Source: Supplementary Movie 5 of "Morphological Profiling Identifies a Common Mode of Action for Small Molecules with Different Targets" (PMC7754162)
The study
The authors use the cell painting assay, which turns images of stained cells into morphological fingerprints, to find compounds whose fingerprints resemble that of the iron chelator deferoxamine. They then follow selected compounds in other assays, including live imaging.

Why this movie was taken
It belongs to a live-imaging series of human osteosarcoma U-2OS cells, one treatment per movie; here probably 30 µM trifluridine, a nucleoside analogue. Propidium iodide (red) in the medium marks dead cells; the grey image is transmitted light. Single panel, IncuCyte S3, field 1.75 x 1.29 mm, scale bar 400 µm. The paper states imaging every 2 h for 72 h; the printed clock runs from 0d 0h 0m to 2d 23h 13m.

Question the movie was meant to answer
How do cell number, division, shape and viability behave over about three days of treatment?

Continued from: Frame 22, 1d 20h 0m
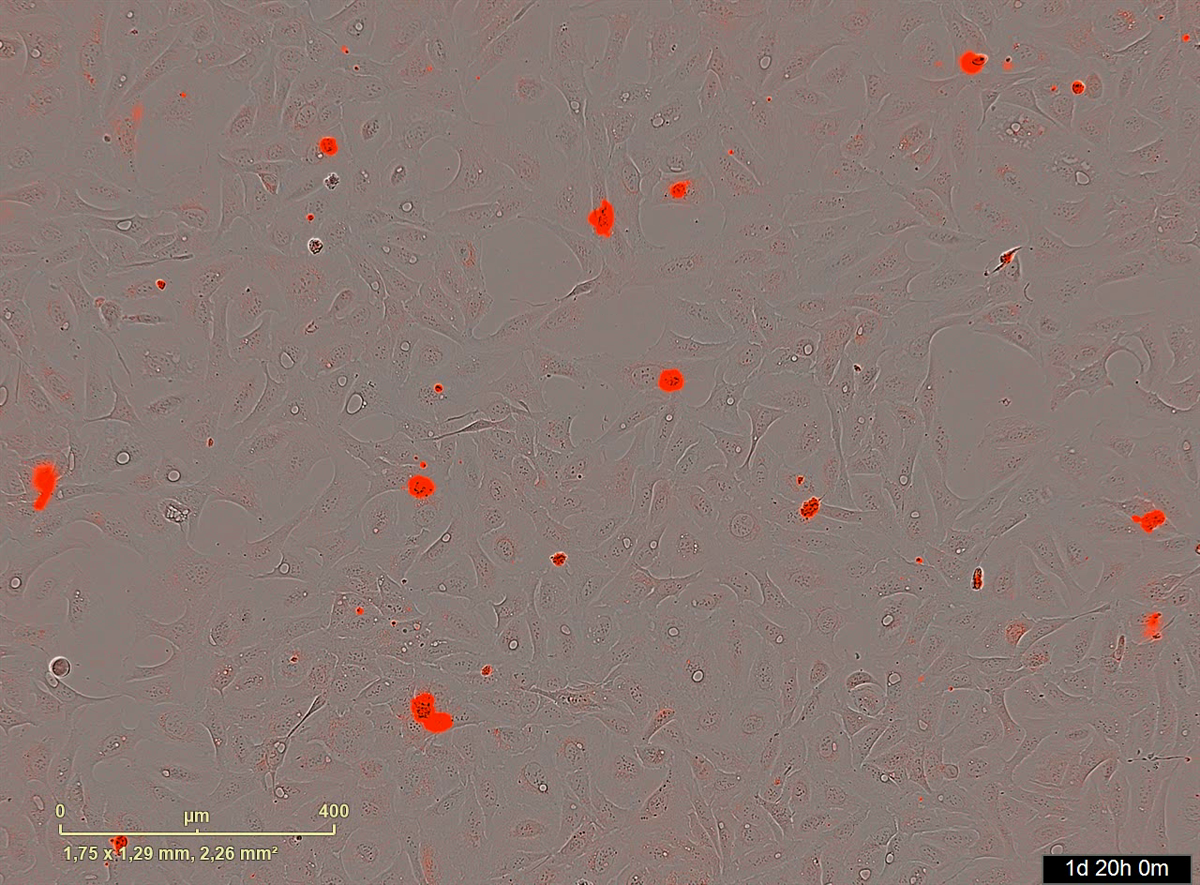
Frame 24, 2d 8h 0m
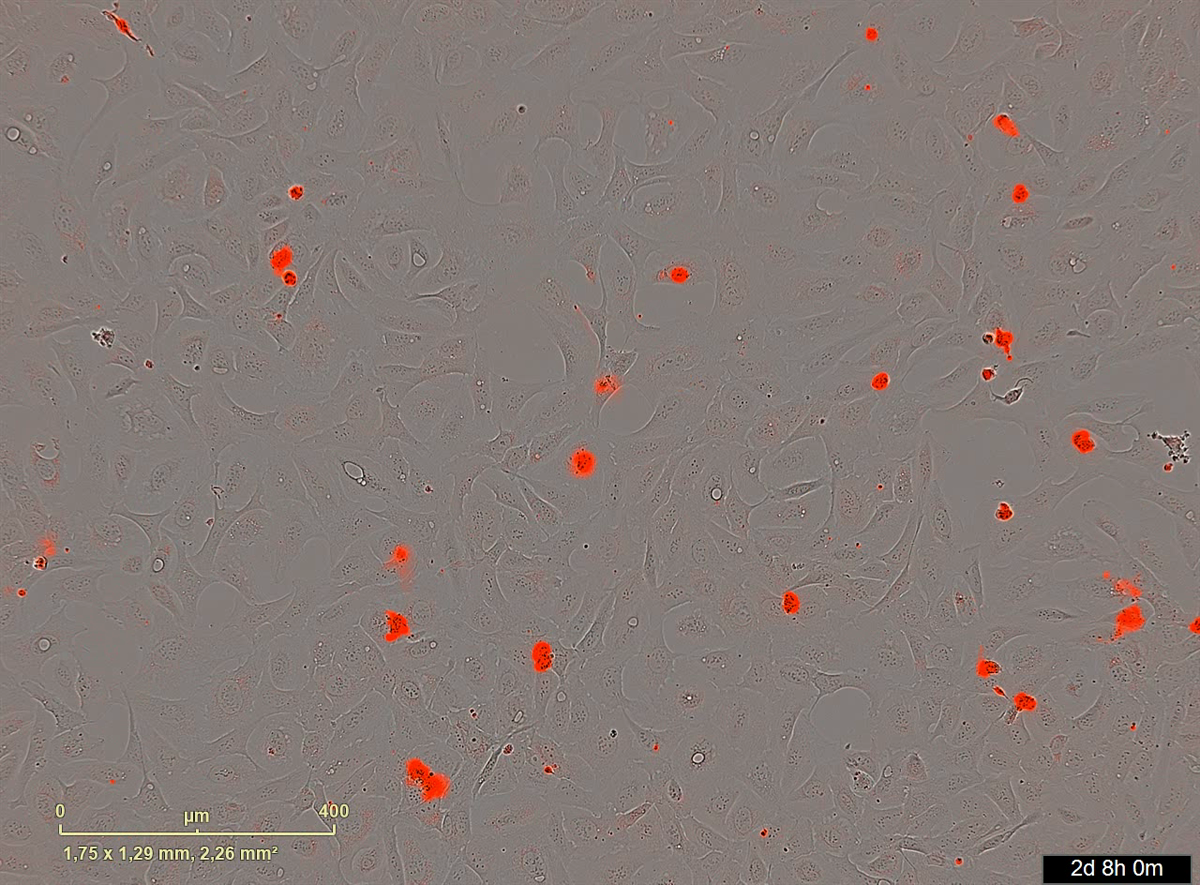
The arrested U-2OS population keeps losing cells, with death still asynchronous: conspicuous propidium iodide-positive bodies rise from about 16 at 44 h to about 23 at 46 h, and stand at about 26 at 56 h. This probably reflects individual cells reaching an apoptotic threshold at different times, although the trigger is not visible. By 46 h, one of the neighbouring blebbing cells has taken up dye and the other has begun to, while a small, partly labelled body becomes broad and bright. At 56 h, further fragmented cells remain largely dye-negative, so new deaths are under way. Older bodies turn diffuse or shrink, so the small net rise after 46 h hides some turnover.

Most survivors are now broad and flat, with large nuclei and distinct nucleoli, and cover about nine tenths of the substrate, as expected if arrested cells keep growing. The large round cell stays single at 46 h and has no recognisable counterpart at 56 h, so an ordinary, rapid mitosis is less likely. No convincing mitotic pair appears. A large perinuclear vacuole persists in a dye-negative cell, again separating vacuolation from immediate death.

Events between 46 and 56 h are unseen, and the shared displacement reflects a shifted field, not migration.

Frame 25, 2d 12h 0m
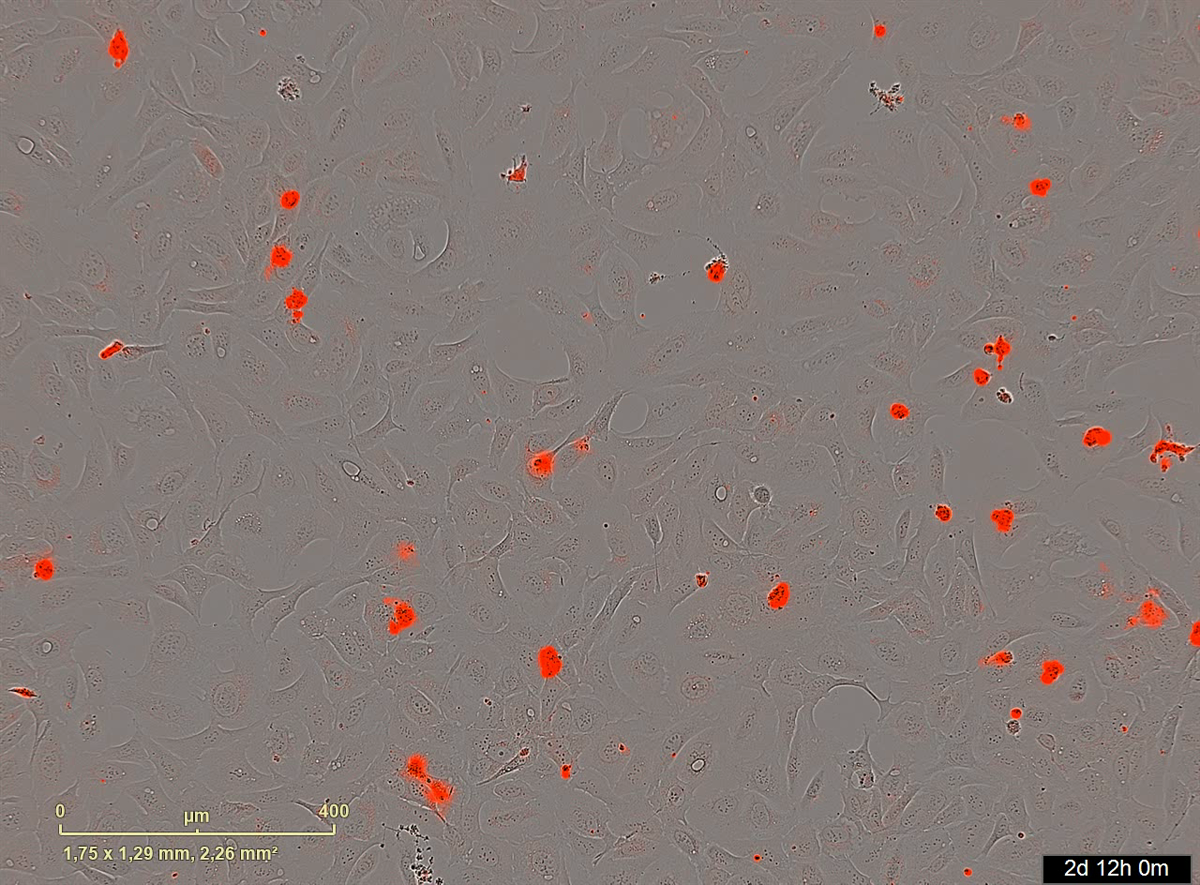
The U-2OS population remains arrested, and death quickens modestly: conspicuous propidium iodide-positive bodies rise from the mid twenties to about thirty, and more cells fragment. Two branched or granular cells that were largely dye-negative at 56 h, one at the field edge, are probably the dye-positive bodies now at those sites, so membrane failure again follows shrinkage and blebbing within hours. A partly labelled body fills in, while its shrunken, elongated neighbour rounds into a granular, still mostly dye-negative remnant. At least three other fragmented cells have little or no dye, so deaths already under way exceed the dye count. The pattern fits delayed apoptosis in cells that cannot resolve S-phase damage, though neither caspase activity nor DNA damage is visible.

Most survivors stay broad and flat, with large nuclei and distinct nucleoli, and only small gaps remain, under a tenth of the field. One large round, dye-negative cell appears, without a partner; it may be attempting mitosis or retracting before death. A large perinuclear vacuole persists in a spread cell, still without death.

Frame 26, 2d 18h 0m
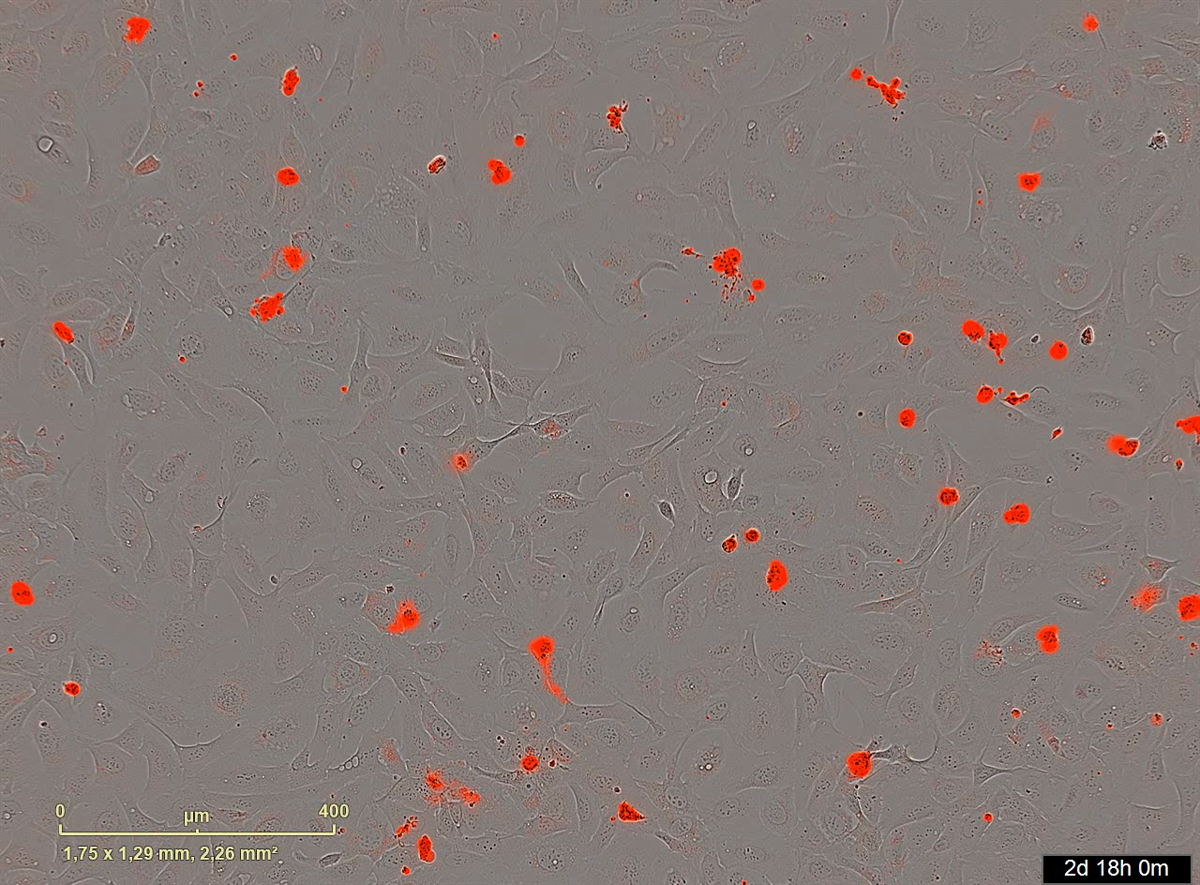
Death now clearly accelerates in the arrested U-2OS population: conspicuous propidium iodide-positive bodies rise from the high twenties to about forty in six hours. Several cells already fragmenting at 60 h complete the familiar sequence. The granular cell, the branched fragments and the remnant near the scale bar are now strongly positive at about the same sites, consistent with apoptosis followed by membrane failure. A retracted cell beside an open gap probably does the same, leaving a bright body next to contracted processes. A few granular cells still hold little dye, so more deaths are under way.

The large round cell is no longer recognisable and left no clear pair; a compact positive body nearby might be its remains, which favours death over mitosis. Some older signals become dim and granular beside spread cells, probably as debris disperses or is engulfed.

Most survivors stay flat, with distinct nucleoli, and reshape the gap edges, so arrest has not stopped movement. Unresolved replication damage probably drives the losses, but events between 60 and 66 h are unseen.

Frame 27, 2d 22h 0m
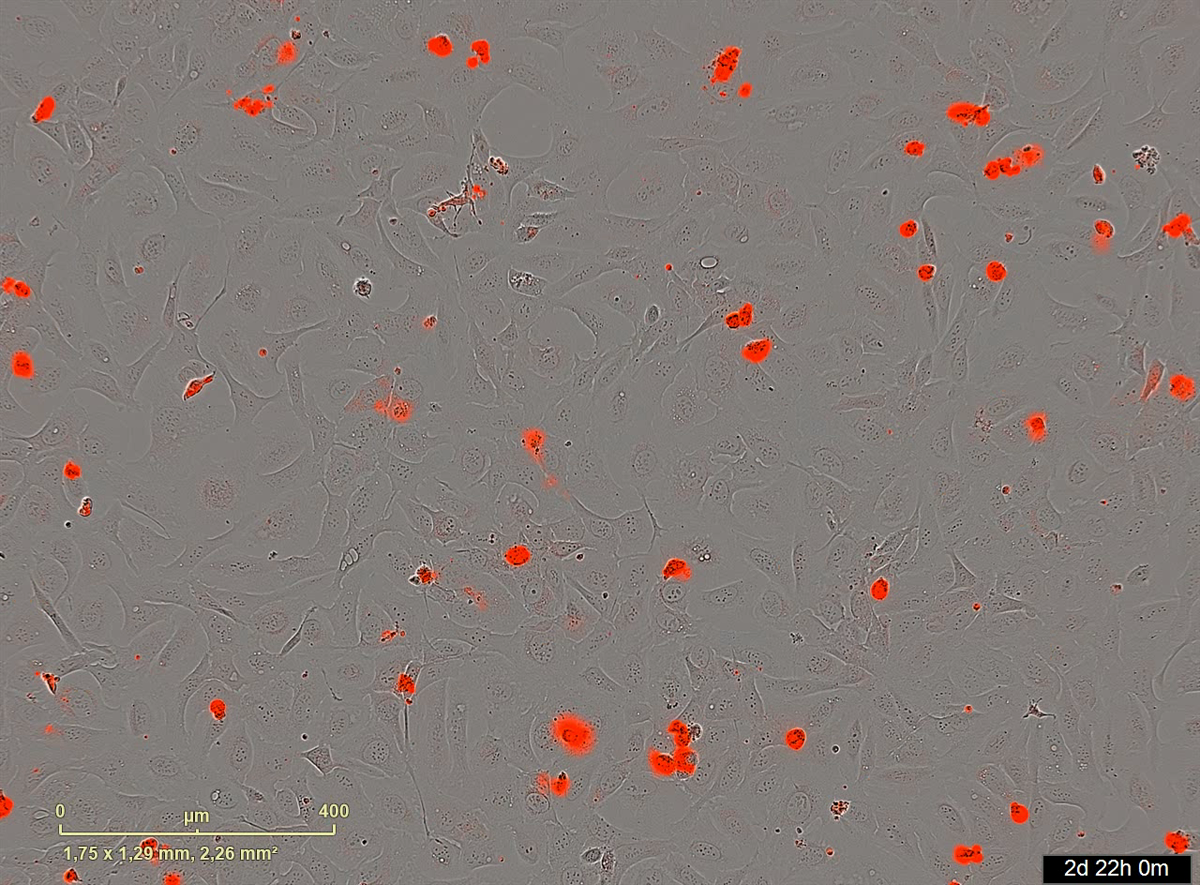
Cells keep dying one by one in the arrested U-2OS population, but this interval cannot show whether death is still accelerating. The field has shifted by roughly a quarter of its height, so the conspicuous cluster of propidium iodide-positive bodies and the broad, bright cell near the scale-bar edge are newly in view, and their death times are unknown.

In the shared area, new losses do appear. Elongated cells beside a large gap have become branched, granular fragments with patchy dye. A dye-negative blebbing cell now lies where spread cells were, and a few compact positive bodies have no clear predecessor, although some may have drifted there. This still fits apoptosis reached at different times, probably after unresolved replication damage. The long-tailed body dims and breaks up, consistent with dispersal or engulfment.

Most survivors remain flat, with distinct nucleoli and no convincing mitotic pair, and a large perinuclear vacuole persists without dye. After nearly three days, the picture is durable arrest with delayed death in a minority, compatible with trifluridine but not specific to it.

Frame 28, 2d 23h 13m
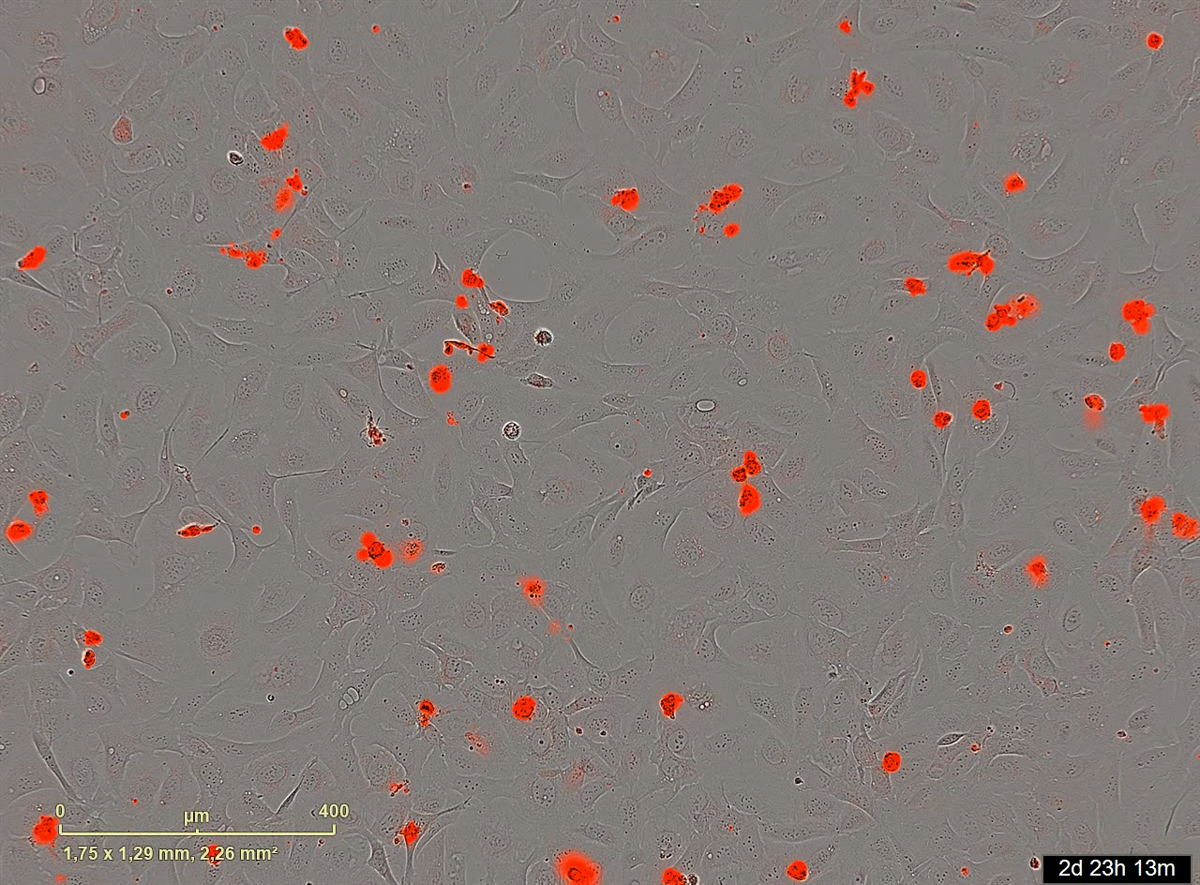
Several U-2OS cells that were already dying lose membrane integrity within about 73 minutes, so death continues to the end of the movie. The dye-negative blebbing cell noted at 70 h is now a propidium iodide-positive cluster, and the branched fragments beside the large gap take up dye strongly. A faintly labelled spindle-shaped cell rounds into a bright body, and a granular, mostly unlabelled cell is probably the positive body now at its site. Near the gap, two granular or vacuolated cells contract into refractile, dye-negative spheres; without partners, they look more like dying cells than mitoses. This fits apoptosis ending in membrane failure, though caspase activity is not shown.

The field has shifted again, so total counts cannot be compared. Most survivors stay flat with clear nucleoli, no convincing mitotic pair appears, and a large perinuclear vacuole persists without dye. Overall, division stops within the first day and death comes later, as trifluridine could cause through replication damage, though other S-phase poisons could too.

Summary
U-2OS cells normally round up, divide and respread about daily. Here rounded cells and pairs stay common through about 6 h, are scarce by 8-10 h and nearly absent by 18 h, while the solvent-control movie keeps about twenty or more per field. Cells already past S phase probably finished dividing while those behind them stopped, as expected if trifluridine inhibits thymidylate synthase and enters DNA. In other p53-wild-type cells it activates p53 and p21, and cells skip mitosis and become senescent (PMC11219725); here p21, DNA content and senescence are unseen.

Arrested cells stay attached, motile and mostly alive. They keep spreading: cell-free area falls from about 40% at 0 h to 19% at 18 h and 10% at 36 h, and to less than 10% by 60 h, although mitoses are almost absent after 18 h. Survivors and their nuclei come to look larger, which suggests continued growth without division.

Scattered cells shrink, bleb and later admit propidium iodide, consistent with apoptosis ending in membrane failure. Conspicuous positive bodies number about 16 at 44 h, 23 at 46 h, 30 at 60 h and 40-45 at 66 h. Deaths continue to 71 h, possibly as individual cells fail to resolve replication damage.

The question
The movie answers most of it. Division is clearest: round pairs in the first hours give way to almost none at 18 h, with no convincing pair at 36, 60 or 71 h, whereas the control keeps dividing and becomes confluent by about 48-54 h. Number rises early, then births nearly cease and deaths subtract, but cells were not counted and field shifts prevent exact comparison. Shape changes from small spindles and polygons to broad, flat cells. Viability stays high through day one, then falls in a minority. Dye-positive bodies alone do not show drug killing, however: the control, with far more and crowded cells, carries about 29 at 48 h, 60 at 60 h and over 100 at 72 h. Arrest and enlargement are thus the distinctive effects. File order fits trifluridine, and division stops later than in the doxorubicin and topotecan movies, but no frame names the compound.

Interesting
1. Vacuolation is transient and partly shared. Small perinuclear vacuoles appear from about 16 h, peak at 26-28 h and become rare by 46-60 h, while larger ones persist in a few living cells. A similar, smaller wave appears in the deferoxamine movie near 28-32 h and few are detected in the control over the same hours, so they may accompany S-phase arrest. They could be macropinosomes or swollen endolysosomes. I am fairly sure of the time course but unsure of the identity. Fluorescent dextran uptake, LAMP1 imaging and single-cell tracking would test this.

2. Living cells probably take up dead neighbours' debris. Early dye lies around dark nuclei in spread cells, one probably divides, and the signal later fades. Confidence is moderate. Labelled debris, a membrane marker and a pH-sensitive dye would separate engulfment from surface binding.

3. Similarly arrested cells diverge: some die from the first day onward, others stay spread at 71 h. Variation in p53 dynamics or in cell-cycle stage at exposure could set fate. The divergence is clear, the cause a guess. FUCCI, p21 and caspase reporters, followed by washout, would test it.

